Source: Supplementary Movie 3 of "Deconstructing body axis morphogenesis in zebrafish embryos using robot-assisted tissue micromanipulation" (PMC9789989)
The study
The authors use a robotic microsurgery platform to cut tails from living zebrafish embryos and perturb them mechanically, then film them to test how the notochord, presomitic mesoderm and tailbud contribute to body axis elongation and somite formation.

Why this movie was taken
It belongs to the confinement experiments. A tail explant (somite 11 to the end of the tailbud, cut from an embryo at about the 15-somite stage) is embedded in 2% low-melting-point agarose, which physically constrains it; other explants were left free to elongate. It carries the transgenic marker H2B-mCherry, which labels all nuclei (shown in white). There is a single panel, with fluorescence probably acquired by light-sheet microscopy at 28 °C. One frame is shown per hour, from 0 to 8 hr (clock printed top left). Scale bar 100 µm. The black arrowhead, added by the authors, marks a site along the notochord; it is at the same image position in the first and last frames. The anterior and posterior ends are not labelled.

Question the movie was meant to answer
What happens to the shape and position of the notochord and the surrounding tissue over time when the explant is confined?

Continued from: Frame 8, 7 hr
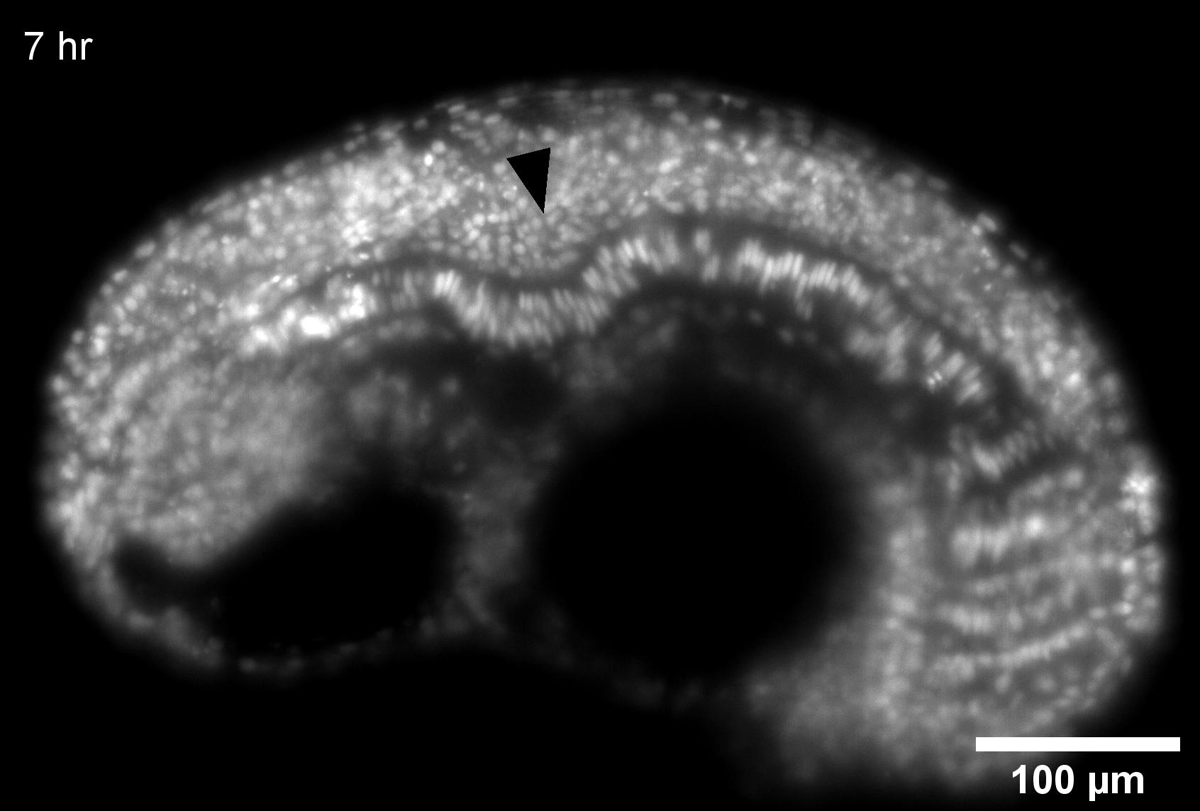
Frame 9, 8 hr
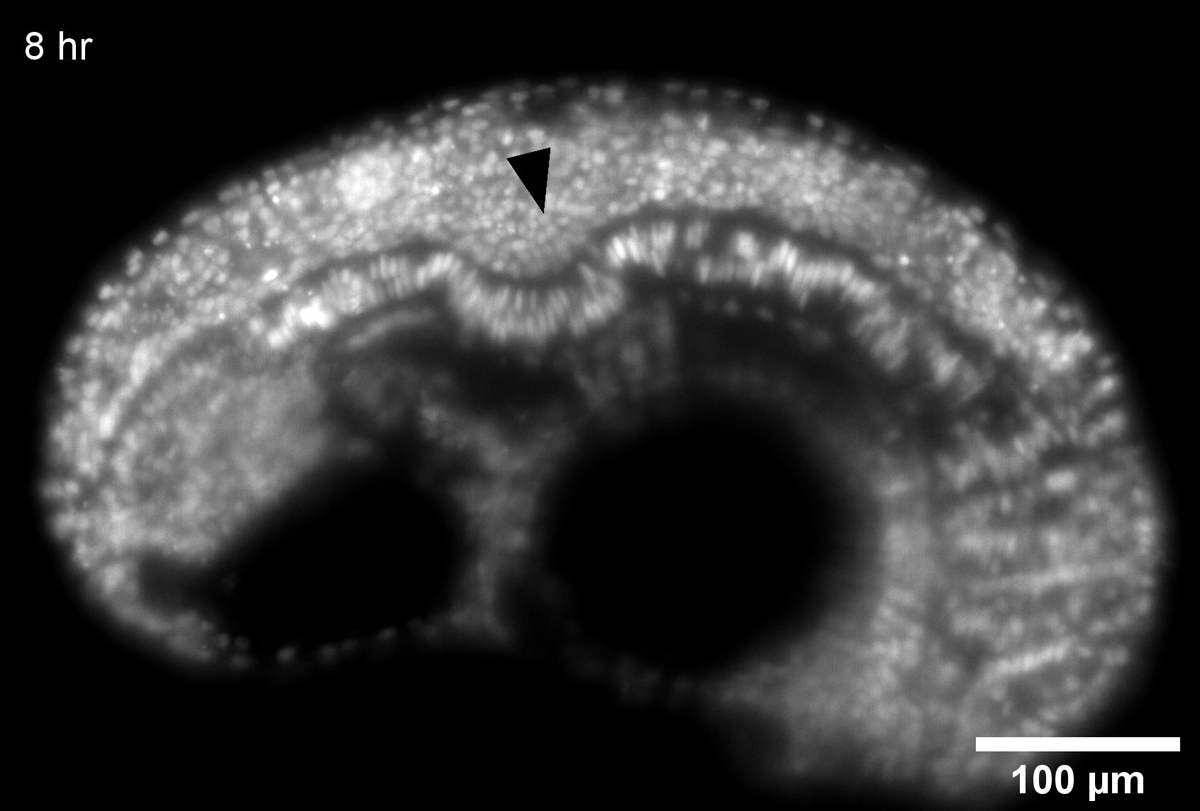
The confined notochord has folded further into a U-shaped loop: the flat floor of 7 hr has become a rounded cup between two sharp shoulders. Its elongated nuclei fan around the cup in sequence, so the stacked cells seem to tilt with the rod and remain connected. The trough is about 25 µm deep, some 3 to 4 µm more than an hour ago, mainly because the tailbud-side shoulder has risen toward the neural side while the floor has stayed level. It has not clearly narrowed, so the walls steepen without the sides closing in. The explant is no wider, so further notochord extension or axial pushing is probably being taken up as curvature. The cup now sits almost directly opposite the arrowhead and has hardly moved this hour.

The probable neural tube fills the cup with its border intact, so the two tissues still deform together. The probable hypochord row stays nearly straight beneath the tailbud-side shoulder, suggesting that ventral tissue is less tightly coupled to the fold.

Neat stacks behind that shoulder are visible again, so the 7 hr patchiness was a section effect. Over the movie, confinement turned a smooth arc into a local, continuous buckle that moved about 30 µm anteriorly after it appeared at 4 hr, though nuclei alone cannot identify the tissue generating the force.

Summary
In the zebrafish tail, a notochord of stacked cells in a constraining sheath normally lengthens alongside the neural tube, mesoderm and tailbud. Here agarose resists that lengthening. At 0 hr the notochord is a smooth, continuous arc. The explant widens by about 20 µm in the first hour, then by only about 15 µm over the next seven. From 1 to 3 hr the arc shifts slightly inward, but changes in optical section make early bending uncertain. At 4 hr the notochord dips toward the concave side between the arrowhead and the probable tailbud, and at 5 hr both its edges follow the dip. The trough then travels anteriorly, mostly between 4 and 6 hr, until it lies opposite the arrowhead. It gains clear shoulders at 6 hr, steepens at 7 hr and becomes a U about 25 µm deep at 8 hr. The transversely elongated nuclei stay in sequence around it, so the rod bends without visible breakage. The probable neural tube fills the trough. Somite-like rows persist at the probable anterior end, so confinement has not disorganised the tissue generally. Continued notochord extension or axial pushing probably feeds the fold.

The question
Under confinement, the notochord changes from a smooth arc to a local, continuous buckle, and the buckled site moves about 30 µm (20 to 30 µm, depending on which edge is traced) toward the anterior between 4 and 8 hr while the explant's outline stays almost still. Opposite the arrowhead the rod ends roughly 35 µm farther toward the concave side than at the start, while the crest beyond shifts only about 15 µm; part of both shifts precedes the bend. The neighbouring neural tissue deforms with it, but the explant's outer contour stays smooth. The movie answers the question clearly for shape and position: compare 0 hr with 4, 5, 6 and 8 hr. As a control, the study's freely growing explant, filmed in bright field, goes from about 480 to 745 µm end to end in 5 hr, partly by uncurling, and its notochord stays smooth. Why the rod folds is answered only partly. The movie shows one explant, and nuclei report neither force nor notochord length directly. Section changes also limit precise timing and prevent following single nuclei from hour to hour.

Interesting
The buckle forms at one site, on the tailbud side of the crest, and migrates anteriorly. The rod may be softer there at first, because vacuolation proceeds from anterior to posterior (PMC8327291), or may lack ventral support; cells still joining or expanding on the tailbud side could then push the fold forward. Alternatively, the bend could move through the rod like a wave. The migration is measured, the cause speculative. Photolabelled notochord stripes would show whether cells travel with the fold, and ablating notochord progenitors or blocking vacuolation would test what drives it.

The probable neural tube thickens over the trough while its outer side stays smooth, and the probable hypochord stays straighter at 8 hr. Dorsal tissue may be more tightly coupled to the notochord than ventral tissue. I am moderately confident of the pattern but less so of the tissue identities. Tissue-specific markers, tracked in three dimensions with matrix attachments disrupted, would test coupling.

A dark cavity beneath the tailbud-end mesoderm is visible from 3 hr, roughly triples in section area by 7 hr and then holds. It could reflect fluid accumulation or tissue retraction, but section shifts prevent a firm volume estimate. A clear pouch also forms under the skin of the free explant's tail, so it may be part of normal growth rather than a product of confinement. Full stacks with a membrane label and an extracellular dye, compared with free explants, would separate these possibilities.

